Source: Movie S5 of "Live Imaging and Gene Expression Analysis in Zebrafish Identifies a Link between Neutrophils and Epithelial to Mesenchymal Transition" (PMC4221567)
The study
The authors express human HRas, wild type or the oncogenic V12 form, in scattered epidermal cells of living zebrafish larvae, and study the shape and gene expression of those cells and the behaviour of innate immune cells around them.

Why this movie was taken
It is the wild-type HRas (control) condition of the macrophage experiment. It shows the trunk epidermis of an anaesthetised chimeric larva, 3.5 days post fertilization, transgenic for mpeg:Dendra. Magenta is RFP-HRas WT, driven mosaically by the krt4 promoter in epidermal cells; green is Dendra in macrophages. Spinning disk confocal, 63x water objective. The large panel is the face-on view; the strips above and at right appear to be side views of the same volume (not stated in the paper). One frame every 2 min, 15 frames, printed clock 0 to 28 minutes. A scale bar is at lower right; its label is too small to read with certainty.

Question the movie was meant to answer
How do macrophages behave, over about half an hour, in relation to epidermal cells expressing wild-type HRas?

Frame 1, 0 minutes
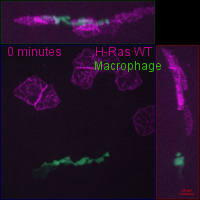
The larval epidermis is a thin two-layered sheet whose flat outer cells seal the body, while macrophages patrol tissue nearby, extending and retracting protrusions as they survey it. Here scattered krt4-driven cells carry extra wild-type HRas, a lipid-anchored switch that normally returns to its inactive, GDP-bound state. V12 stays largely GTP-bound, so this control asks whether added Ras protein, without the locking mutation, draws macrophages.

The HRas cells look like healthy epithelium: flat, polygonal and still joined to their neighbours, some as pairs. RFP-HRas traces their membranes, brightest where two expressing cells meet, probably because both membranes contribute to that border. The internal spots and short lines could be HRas on Golgi or endosomes, or folds of the surface membrane such as microridges; a rounded outline in one cell probably marks its nucleus. Unlabelled epidermis presumably fills the gaps.

The Dendra-positive macrophage is stretched into a knobbly strand with a faint, thin sheet at one end, a shape typical of a cell extended through a narrow space, although two cells end to end are possible. It touches no HRas cell face-on; the overlap in one side view comes from projection, since the other separates them. One frame cannot show its direction of travel.

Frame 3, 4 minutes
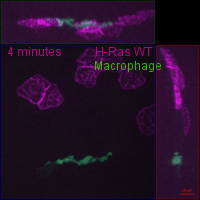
The macrophage is holding its ground, remodelling its edges without migrating toward the HRas cells. Macrophage and epithelium shift together by 2 to 3 µm in the same direction (taking the bar as 10 µm), so the whole larva has drifted; measured against the epidermal cells, the macrophage keeps its place and its strand-like shape. Only its extremities change. The end nearest the lone HRas cell splits into two short prongs at 2 minutes, reaching about a micrometre farther, and by 4 minutes has drawn back into a small knob. A brief burst of actin assembly followed by collapse of the prongs would explain this, as in surveying macrophages elsewhere. The thin sheet at the opposite end loses about 40% of its Dendra signal while the body loses about 15%, yet its outline does not move. Bleaching alone would dim both alike, so the sheet is probably thinning in place and not withdrawing.

The HRas cells keep their outlines and shared borders, giving no sign of rounding or extrusion. Most of their internal spots and short lines also stay where they were, so these are not fast-moving vesicles. So far, wild-type HRas has drawn no visible approach or contact.

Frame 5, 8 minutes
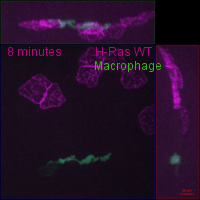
The macrophage is withdrawing one tip while the rest of the cell stays parked. Its end nearest the lone HRas cell still carries the small knob at 6 minutes, but by 8 minutes the knob has merged into the thicker segment behind it, leaving a shorter, blunter tip. The tip pulls back against the continuing drift, so the gap to that HRas cell widens by about 2 µm. Actomyosin contraction after loss of tip adhesion is a likely cause, and such retraction fits surveying rather than pursuit.

The macrophage's main swellings and the faint sheet at its other end move with the epithelium. The sheet stops fading and its outline still holds, so its early thinning was not the start of a withdrawal. No new protrusion replaces the lost tip, so the cell shortens without relocating.

The HRas cells stay flat and joined, and their internal spots and lines mostly keep their arrangement. Wild-type HRas still draws no visible approach.

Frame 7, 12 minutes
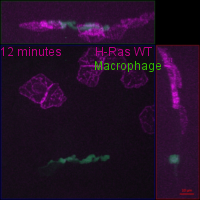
The macrophage is still pulling in the tip nearest the lone HRas cell, and has not begun to migrate. The small upturned point left at 8 minutes is mostly absorbed by 10 minutes, and by 12 minutes the end is rounded. A projection also disappears from its side-view profile, so this is a real change of shape. The tip moves back by two to three micrometres against the slight continuing drift, while the rest of the strand stays in register with the epithelium. Local contraction with no new actin-driven protrusion would explain this. The thin sheet at the other end persists, though faint, and does not advance, so the retraction is not yet the rear of a moving cell.

The HRas cells remain flat and joined. The smaller cell of the pair deepens a slight concavity in its free edge, by a fraction of a micrometre, to about 1 µm. A focus change is an unlikely cause, because the face-on view appears to combine the depths at which these cells lie; minor border remodelling is more likely. The rounded outline in its partner keeps its place, which fits a nucleus.

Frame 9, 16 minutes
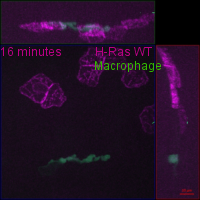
The macrophage has stopped pulling in its tip and is now resting in place. Its end moves only as far as the drifting epithelium does, so the retraction of the previous minutes is over; it took about six minutes and left the tip 4 to 5 µm back from where the knob had been. The end stays a rounded bead, set off from the rest of the strand by a narrow neck, as expected if cortical tension holds an end that is no longer protruding. The faint sheet at the opposite end stays put, and the cell makes no move toward an HRas cell.

A small Dendra-channel signal appears at 16 minutes over the lone HRas cell, at the edge of the field. It appears in all three views, at the edge of that cell's side profile, probably on its outer face. It could be the tip of a second macrophage entering the field, or a fluorescent particle on the skin; a single frame cannot establish contact.

The HRas cells remain flat and joined. The concavity in the pair's free edge persists at its 12-minute depth or slightly more, so the border has settled into its new shape instead of springing back.

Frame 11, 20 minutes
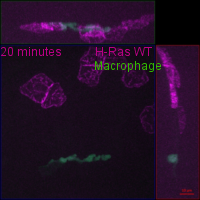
The macrophage remains parked, with its retracted tip holding its new position: the tip shifts only with the drifting epithelium, so its distance from the lone HRas cell is unchanged. The end bead keeps its size, and any reshaping is too small to resolve, so the cortex there is quiet and no new protrusion forms. The faint sheet at the opposite end stays in place, so neither end is leading a migration. The whole cell goes on dimming gradually, probably from bleaching of Dendra, which makes any very thin process harder to see.

The Dendra-channel signal over the lone HRas cell is gone by 18 minutes and does not return, making a second macrophage unlikely; a passing particle or detection artefact fits better, and it should not count as contact.

The HRas cells stay flat and joined. In the smaller cell of the pair, the spots and short lines largely keep the pattern they had at 16 minutes, and its concave free edge persists. Wild-type HRas still elicits no visible approach.

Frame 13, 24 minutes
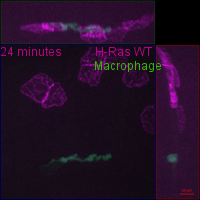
The macrophage remains parked, with almost no change in shape. The tip nearest the lone HRas cell moves only as far as the drifting epithelium; a slight upward corner at 24 minutes is under half a micrometre, too small to count as a new protrusion. At the opposite end, the thin sheet dims a little more than the body does, but its outer edge stays fixed, so it may be thinning slightly without folding or withdrawing. Neither end advances toward an HRas cell.

The HRas pair stays flat and joined, and the concavity in its free edge is still there, so the change of border has now lasted more than ten minutes. The spots and short lines in the smaller cell keep most of their arrangement, which argues against rapid vesicle traffic as their main source. The nuclear outline in its partner persists. Added wild-type HRas still provokes neither visible extrusion nor macrophage approach.

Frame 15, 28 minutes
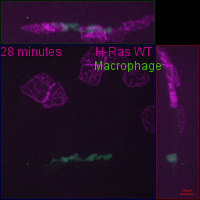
The macrophage ends the half hour where it began relative to the epithelium, still extended but with a shortened tip. That tip shifts only with the drifting HRas cells, and no new protrusion has grown from it. The thin sheet at the other end keeps the brightness and outline it had at 24 minutes, so it is neither withdrawing nor spreading. The whole cell has lost a little under half of its Dendra signal since the start, probably mainly by bleaching, so fine processes could now escape notice.

The HRas cells remain flat and joined. The smaller cell of the pair still has its concave free edge and much of the spot-and-line pattern it had at the start, altered only gradually over the half hour; slowly changing membrane folds or a fairly fixed internal compartment would fit this. An isolated Dendra-channel speck at 28 minutes is probably detector noise.

Over 28 minutes, this macrophage neither approaches nor contacts a wild-type HRas cell. That suggests added HRas alone is not a strong attractant here, but one macrophage cannot establish it without the V12 comparison.

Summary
The larval epidermis is a thin sealing sheet. Here, scattered krt4-driven cells carry extra wild-type HRas, which normally cycles back to its inactive GDP-bound state. Macrophages survey such tissue by extending and retracting protrusions.

One Dendra-positive macrophage (possibly two cells end to end) lies as a knobbly strand away from the HRas cells, with a faint sheet at one end. Skin-resident macrophages of elongated shape that squeeze between other cells are known from zebrafish larvae (PMC3001901). The tip nearest the lone HRas cell splits into two short prongs at 2 minutes, is a knob at 4 to 6, and then shortens by 4 to 5 µm until about 12 (taking the bar as 10 µm), probably by actomyosin contraction. From 12 minutes it is a rounded end that hardly changes. The sheet dims early but keeps its outline. The main body and sheet keep their places relative to the epithelium, because the whole larva drifts.

The HRas cells stay flat, polygonal and joined for all 28 minutes. Their internal spots and lines change only gradually. One cell's free edge becomes more concave by 12 minutes and stays so, while no cell visibly rounds up or is extruded.

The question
The movie answers partly. The one macrophage that can be followed neither migrates toward nor touches a wild-type HRas cell, and its retraction widens the gap to the nearest one by about 4 µm. The frames at 6, 8 and 12 minutes show the retraction; those at 16, 20 and 28 show it parked. Overlap with HRas cells in one side view is a projection effect, because the other views separate them. The brief Dendra-channel signal at 16 minutes over the lone HRas cell is gone by 18, so contact is not established. In the paper's V12 macrophage movie, branched macrophages already overlie V12 cells at the start, and one extends a process along a further V12 cell by 8 to 10 minutes. The contrast is clear, but it is one field against one field, and neither movie shows how the macrophages arrived. Without a control region free of expressing cells, this movie cannot show that wild-type HRas is generally ignored. Dendra fades by a little under half, so thin protrusions could be missed.

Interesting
1. The macrophage stays stretched and parked while only one end retracts. It may be confined or anchored along a structure such as a nerve, vessel or muscle boundary. I am confident of the behaviour, not the cause. Labelling those structures, with an actin reporter in macrophages, would test this; a nuclear marker would show whether it is one cell.

2. The sheet loses about 40% of its Dendra signal in the first 4 minutes, against about 15% for the body, and then roughly levels off with its outline unmoved. This happens before the opposite tip retracts. The sheet may be thinning as cytoplasm drains into the strand. I have moderate confidence in the dimming and low confidence in the cause. A membrane marker beside a cytoplasmic one in the macrophage would separate thinning from bleaching.

3. The smaller cell of the HRas pair develops a deeper concavity in its free edge, from about 0.6 to 1 µm by 12 minutes, and holds it, while its border with the other HRas cell persists. The two edges might differ in tension, or unlabelled neighbours might push on it. Confidence is moderate for the shape, since the change is below one micrometre, and low for the cause. Labelling all membranes, tracking borders and laser-cutting junctions would test it.

